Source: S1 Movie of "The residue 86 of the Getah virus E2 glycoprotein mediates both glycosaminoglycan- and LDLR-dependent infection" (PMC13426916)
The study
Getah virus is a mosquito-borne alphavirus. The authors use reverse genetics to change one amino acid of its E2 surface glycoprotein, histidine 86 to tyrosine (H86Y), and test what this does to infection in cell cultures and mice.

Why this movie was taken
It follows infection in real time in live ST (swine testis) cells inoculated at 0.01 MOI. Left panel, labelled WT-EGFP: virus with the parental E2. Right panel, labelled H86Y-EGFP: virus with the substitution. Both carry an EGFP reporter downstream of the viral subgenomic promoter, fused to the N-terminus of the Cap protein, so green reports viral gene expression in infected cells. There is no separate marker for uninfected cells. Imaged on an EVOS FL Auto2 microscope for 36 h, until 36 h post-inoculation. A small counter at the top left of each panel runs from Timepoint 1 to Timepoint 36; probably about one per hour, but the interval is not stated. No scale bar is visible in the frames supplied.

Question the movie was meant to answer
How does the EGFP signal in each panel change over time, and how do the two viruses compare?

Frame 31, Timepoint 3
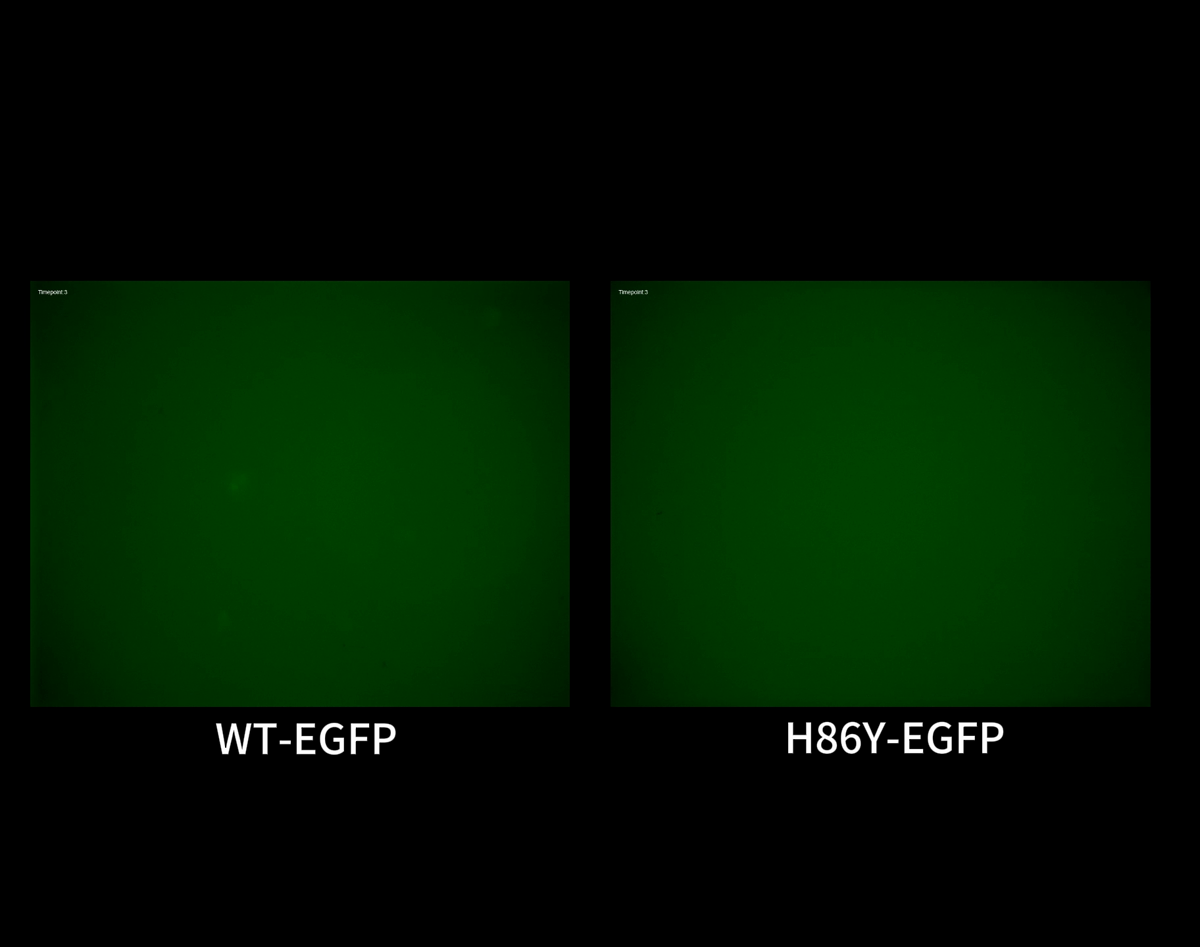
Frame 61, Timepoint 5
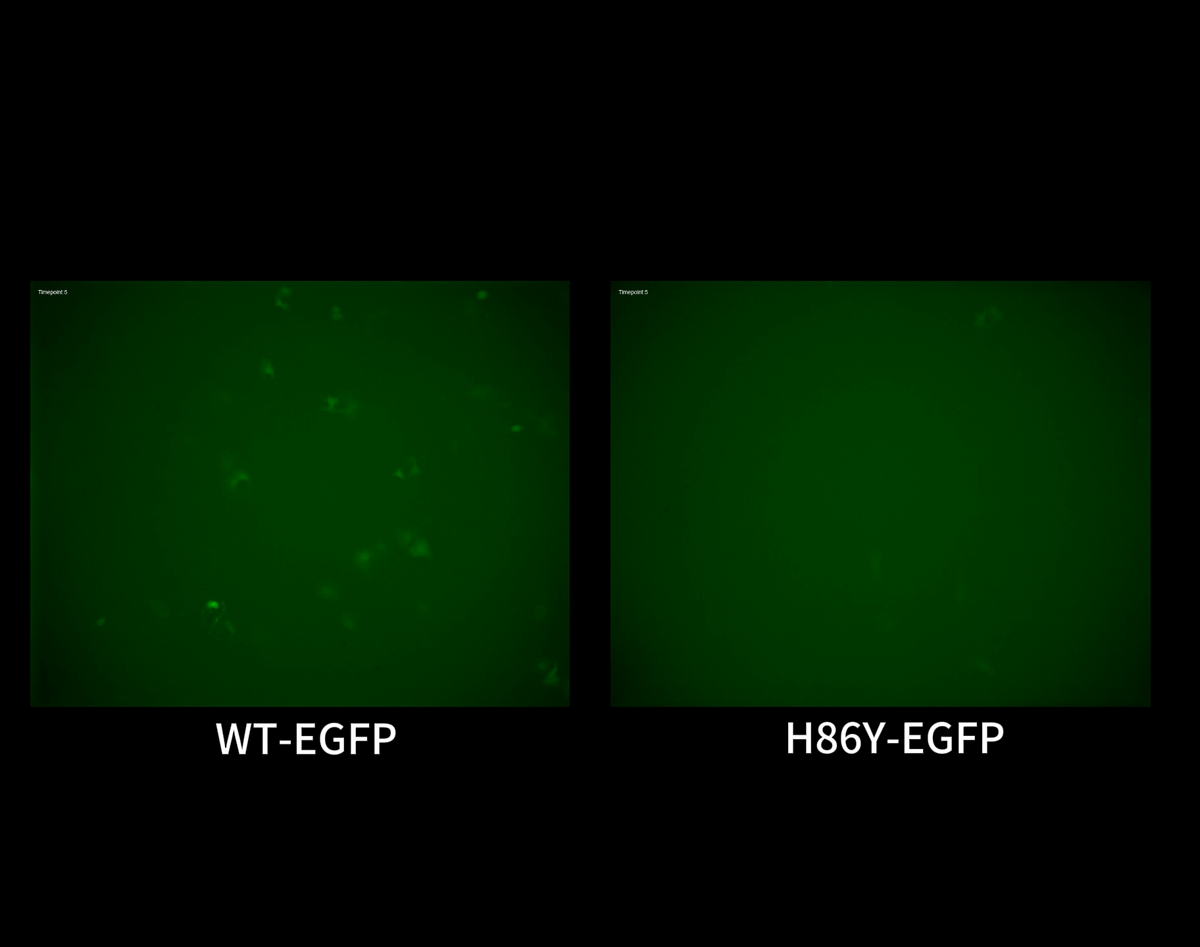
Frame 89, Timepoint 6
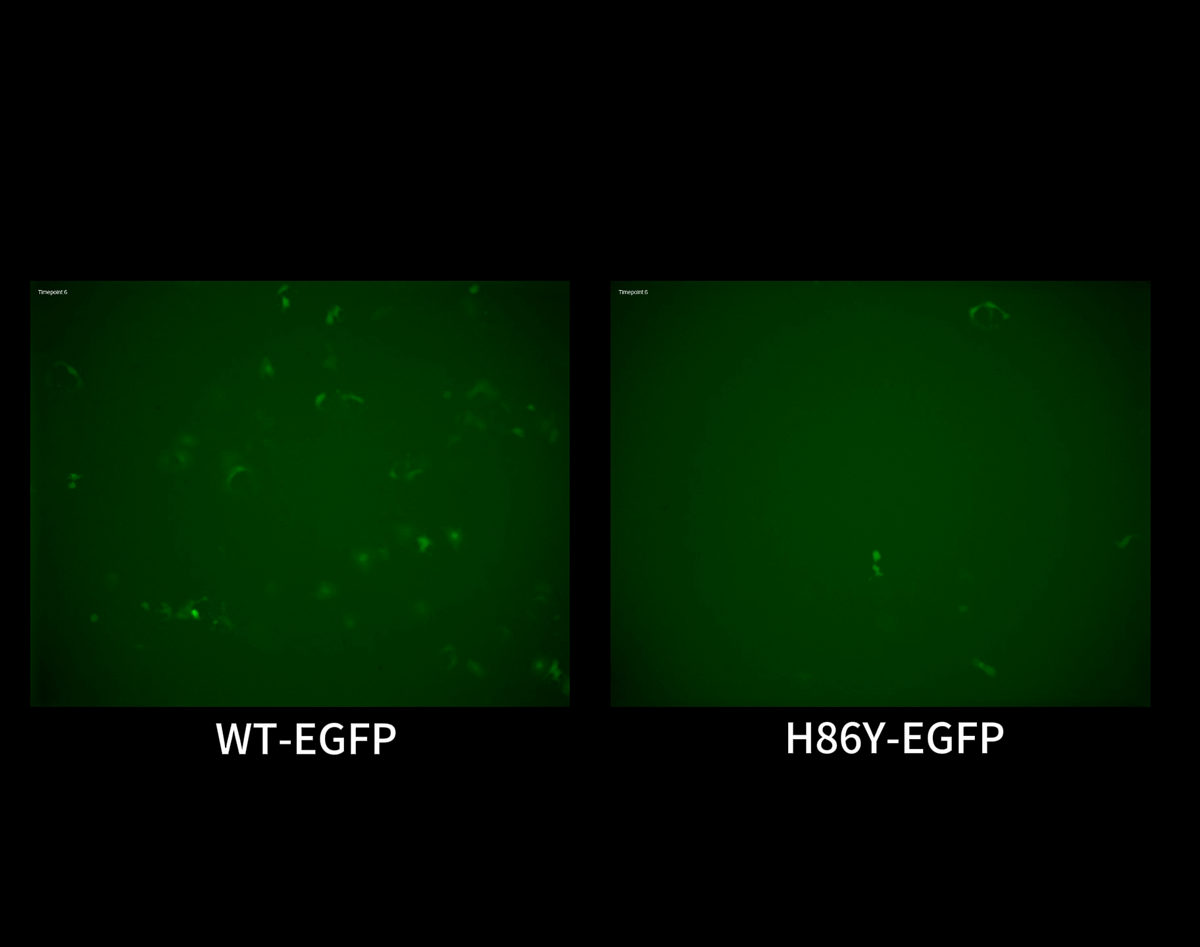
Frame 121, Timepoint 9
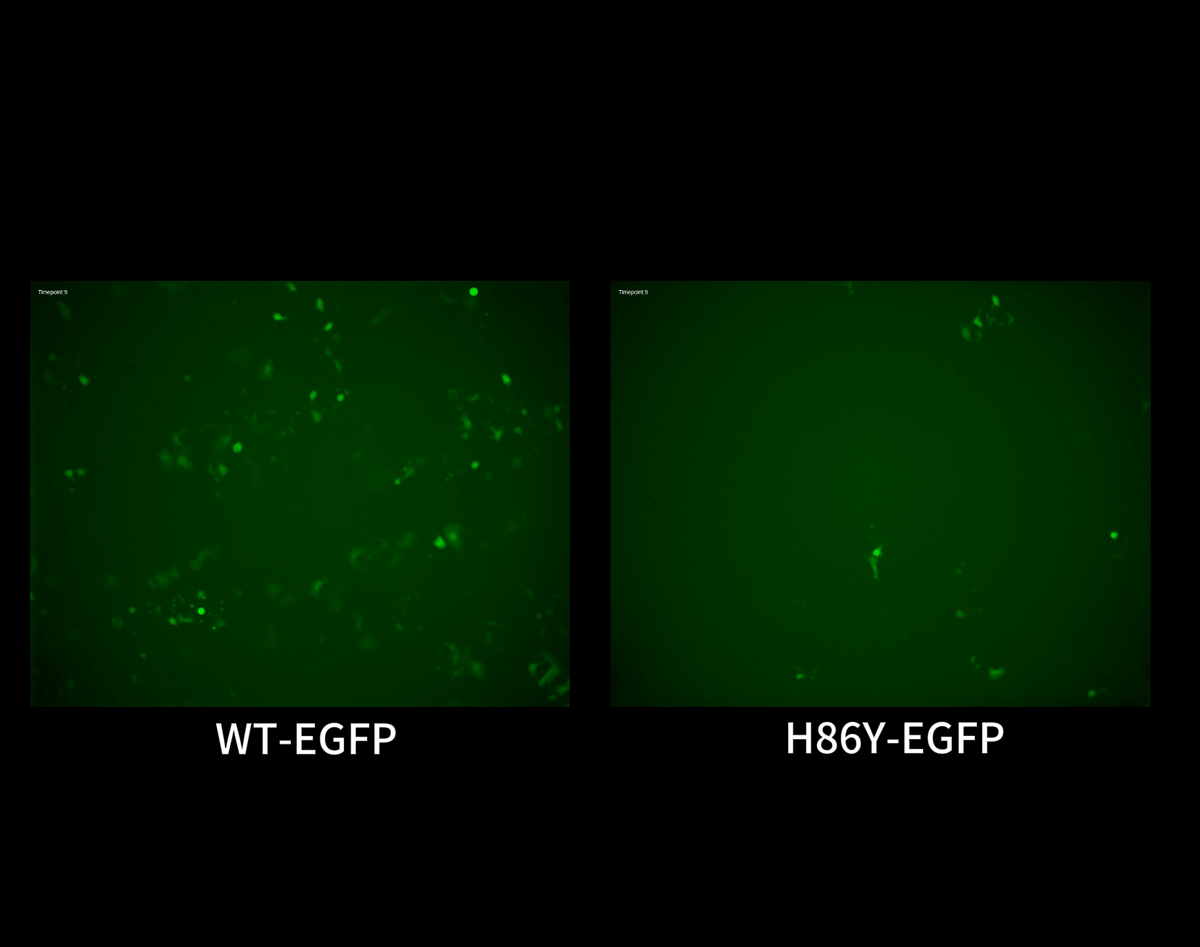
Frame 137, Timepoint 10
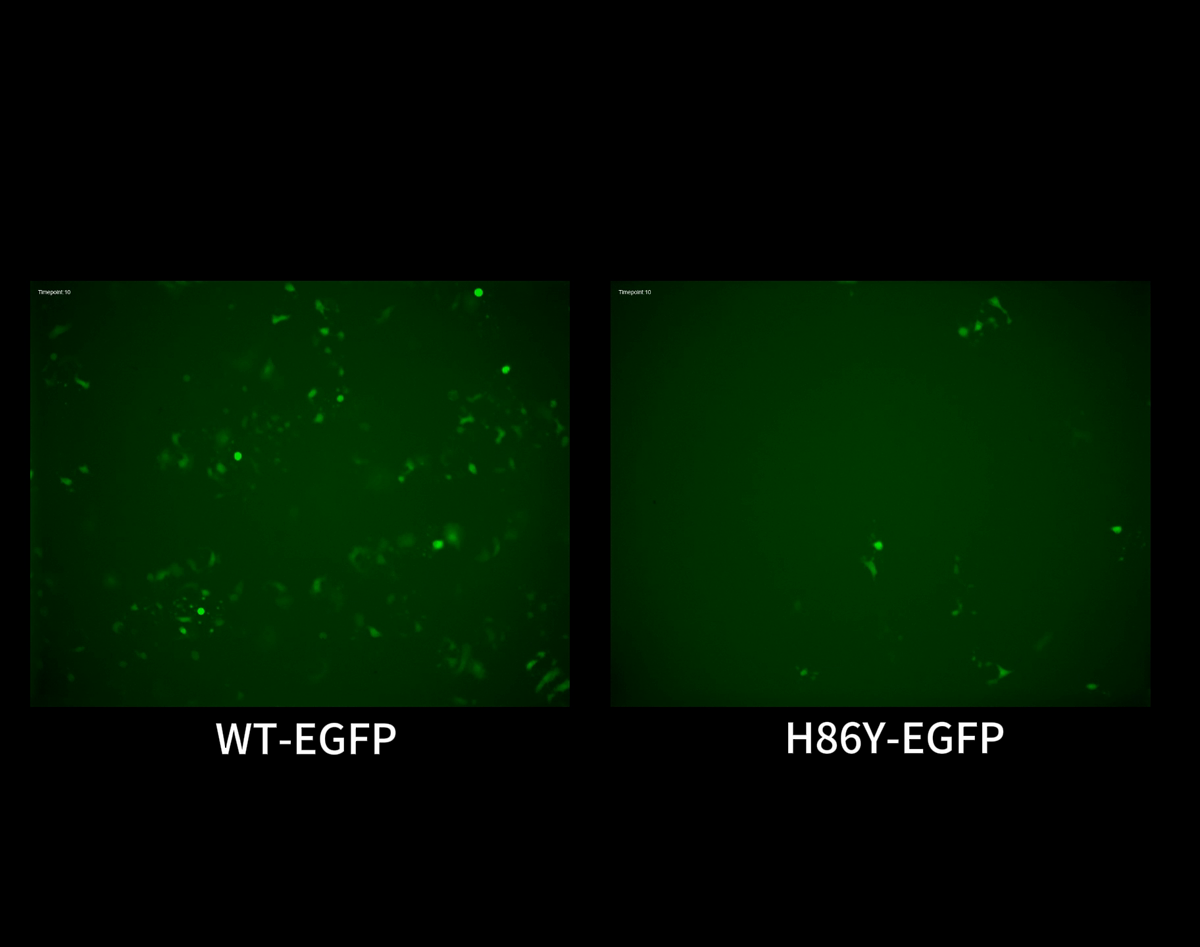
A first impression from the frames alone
One constant scaling factor, set early, accounts for the H86Y lag, rise and plateau; an entry defect should instead compound with each round of spread. Seen: from about Timepoint 7, WT positives outnumber H86Y by a roughly steady five- to sevenfold, ending near 140 against 24. Dividing the WT counts in the notes by about six (about 10, 20, 40 and 70 at Timepoints 4, 5, 6 and 9) predicts about 2, 3, 7 and 12 H86Y cells. That is close to the few faint patches at 5, five sites at 6 and about ten at 9. The later H86Y onset therefore needs no slower replication, since a smaller sample shows its first positive later. Inference: if H86Y lowered entry per particle and WT spread through several rounds, the gap should multiply with each round, but it does not. Either nearly all positives in both fields are first-round infections, or the deficit is a single founding event, such as a lower effective dose or a failed first attachment step. Counts come from one field each and H86Y numbers are small.

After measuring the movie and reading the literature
Mutant Getah virus infection tracks a scaled-down wild type
In one field per virus, the mutant lights up about one fifth to one sixth as many cells as the normal virus from the first wave onward, and having fewer infected cells is enough to explain why its first green cell shows up later.

The question is where the H86Y deficit arises: in founding infected cells, in expression inside them, or in each round of spread. The deciding tests (blocked later rounds, founder-matched inocula, many fields, a marker for all cells) cannot be run on one movie with one field per virus.

The observation stands. Panels share background and display range. WT spots exceed H86Y about four- to sixfold over Timepoints 6-19 and six- to eightfold later, ending near six; fluorescence goes from about 4.5 to 6. Among 332 WT and 57 H86Y first appearances, the ratio is 53/10 by Timepoint 6 and 87/10 after Timepoint 18. Removing likely fragments leaves 272 and 45 with the same pattern. The trend, 1.24-fold per ten timepoints, has an interval spanning one: constant fits, and so does mild widening.

The onset argument mostly holds. Thinned to the H86Y number, WT would show its first cell as late as Timepoint 5 in about 9-11% of draws and its fifth as late as observed in over 60%; one strict fragment filter lowers the former to 3-4%. So a small real delay is not excluded. H86Y cells are not slow once on: 12 of 23 early ones turn bright within three timepoints, against 24 of 120 for WT. That difference itself breaks perfect scaling, though crowding and fragments in the WT field may cause it. The paper's 'later with less intensity' thus describes the field better than the cell.

The mechanism is only partly supported. Full compounding predicts 3-5 late H86Y births where 16-32 remain after fragment removal. But the reader's two alternatives are incomplete: local spread at high dose could hide an entry defect. Late H86Y births do lie near early ones, yet early births are clustered too, so uneven cell density, division or debris could do the same. First-round-only infection sits badly with 27% WT-positive cells at nominal MOI 0.01. A founder deficit is independently plausible: in single-round CHO infection at equal MOI, H86Y infects fewer cells, and H86Y attaches poorly to ST cells. In ST it is inferred.

Much is already plotted: Fig 2F ratios near 4, 5 and 5 and parallel ST titres. The sixfold size is not general, since flow gives under twofold. Matching stills by eye suggests the counter starts several hours after inoculation. The nearest outside paper, on chikungunya E2 N218K, shows a gap that closes with time. What is left as new is the sampling account of the onset lag.

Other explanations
1. Nearly all positives are first round. For: plateau by about TP18, matched shapes. Against: new positives to TP32; 27% WT-positive by flow at nominal MOI 0.01, unless the BHK titre underestimates ST infection. About 0.15. 
2. Entry defect that compounds fully, each later round independent. If births before the cut are round one, it predicts 7.5, 7.8 and 5.2 late H86Y births against 43, 34 and 23 seen; with fragments within 12 px removed, 5.1, 4.1 and 2.8 against 32, 26 and 16 (P at most 0.0001; strict detector P at most 0.002). This excludes only the simple form; cells are not independent, and the rounds are not seen directly. Full form about 0.03; mild compounding remains open (late ratio CI 4.7-17.5). 
3. Field sampling or uneven cell density. For: one field each, no cell marker, early positives clustered (Clark-Evans 0.73 WT, 0.35 H86Y), smaller gap by flow. Likely sets part of the factor; as main cause about 0.2. 
4. Slower expression or replication within H86Y cells. Against: 12 of 23 early H86Y cells turn bright within 3 timepoints against 24 of 120 WT; aligned median rise not slower. For: first H86Y positive is at the late edge of the thinning range (P 0.085-0.107; 0.03-0.04 with a 30 px exclusion). About 0.05.

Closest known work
Nearest: PMC13426916 (source, opened): plots the near-constant fluorescence ratio and parallel ST titres and shows the single-round deficit in CHO; what is left is the scaling inference, that onset lag in this field needs no slower expression. PMC13610807 (opened, passages): CHIKV E2 N218K raises heparan-sulfate attachment, lowers RNA/PFU, gives more antigen-positive Vero cells at 12 h and less difference at 24 h at MOI 0.01; same kind of mutation, opposite direction, gap closes. PMC2836379 (opened, passages): Sindbis E2 and heparan sulfate determine infection of some cell types although BHK/Vero infectivity is similar; no time-lapse. PMC4984635 (opening of abstract only, not opened): VSV reporter spread from single cells. PMC5094736 (opening only, not opened): earlier HIV onset from multiple infections per cell. PMC11992769 (opening only, not opened): GETV reverse genetics.

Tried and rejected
Display or exposure difference: rejected. Drift: median shift about zero, at most 2 px. Repeated frames: each timepoint held 15 frames. Full compounding: rejected in its simple form, also after removing fragments; with 20-30 px exclusion and the last cut it is not always rejected (P 0.01-0.13), but only 2-5 late H86Y births remain there. Slower single-cell rise: not found; early brightening goes the other way. High-threshold counts suggest a widening ratio, explained at least partly by early bright H86Y cells. Spatial test as proof of second rounds: not accepted, early births are clustered too.

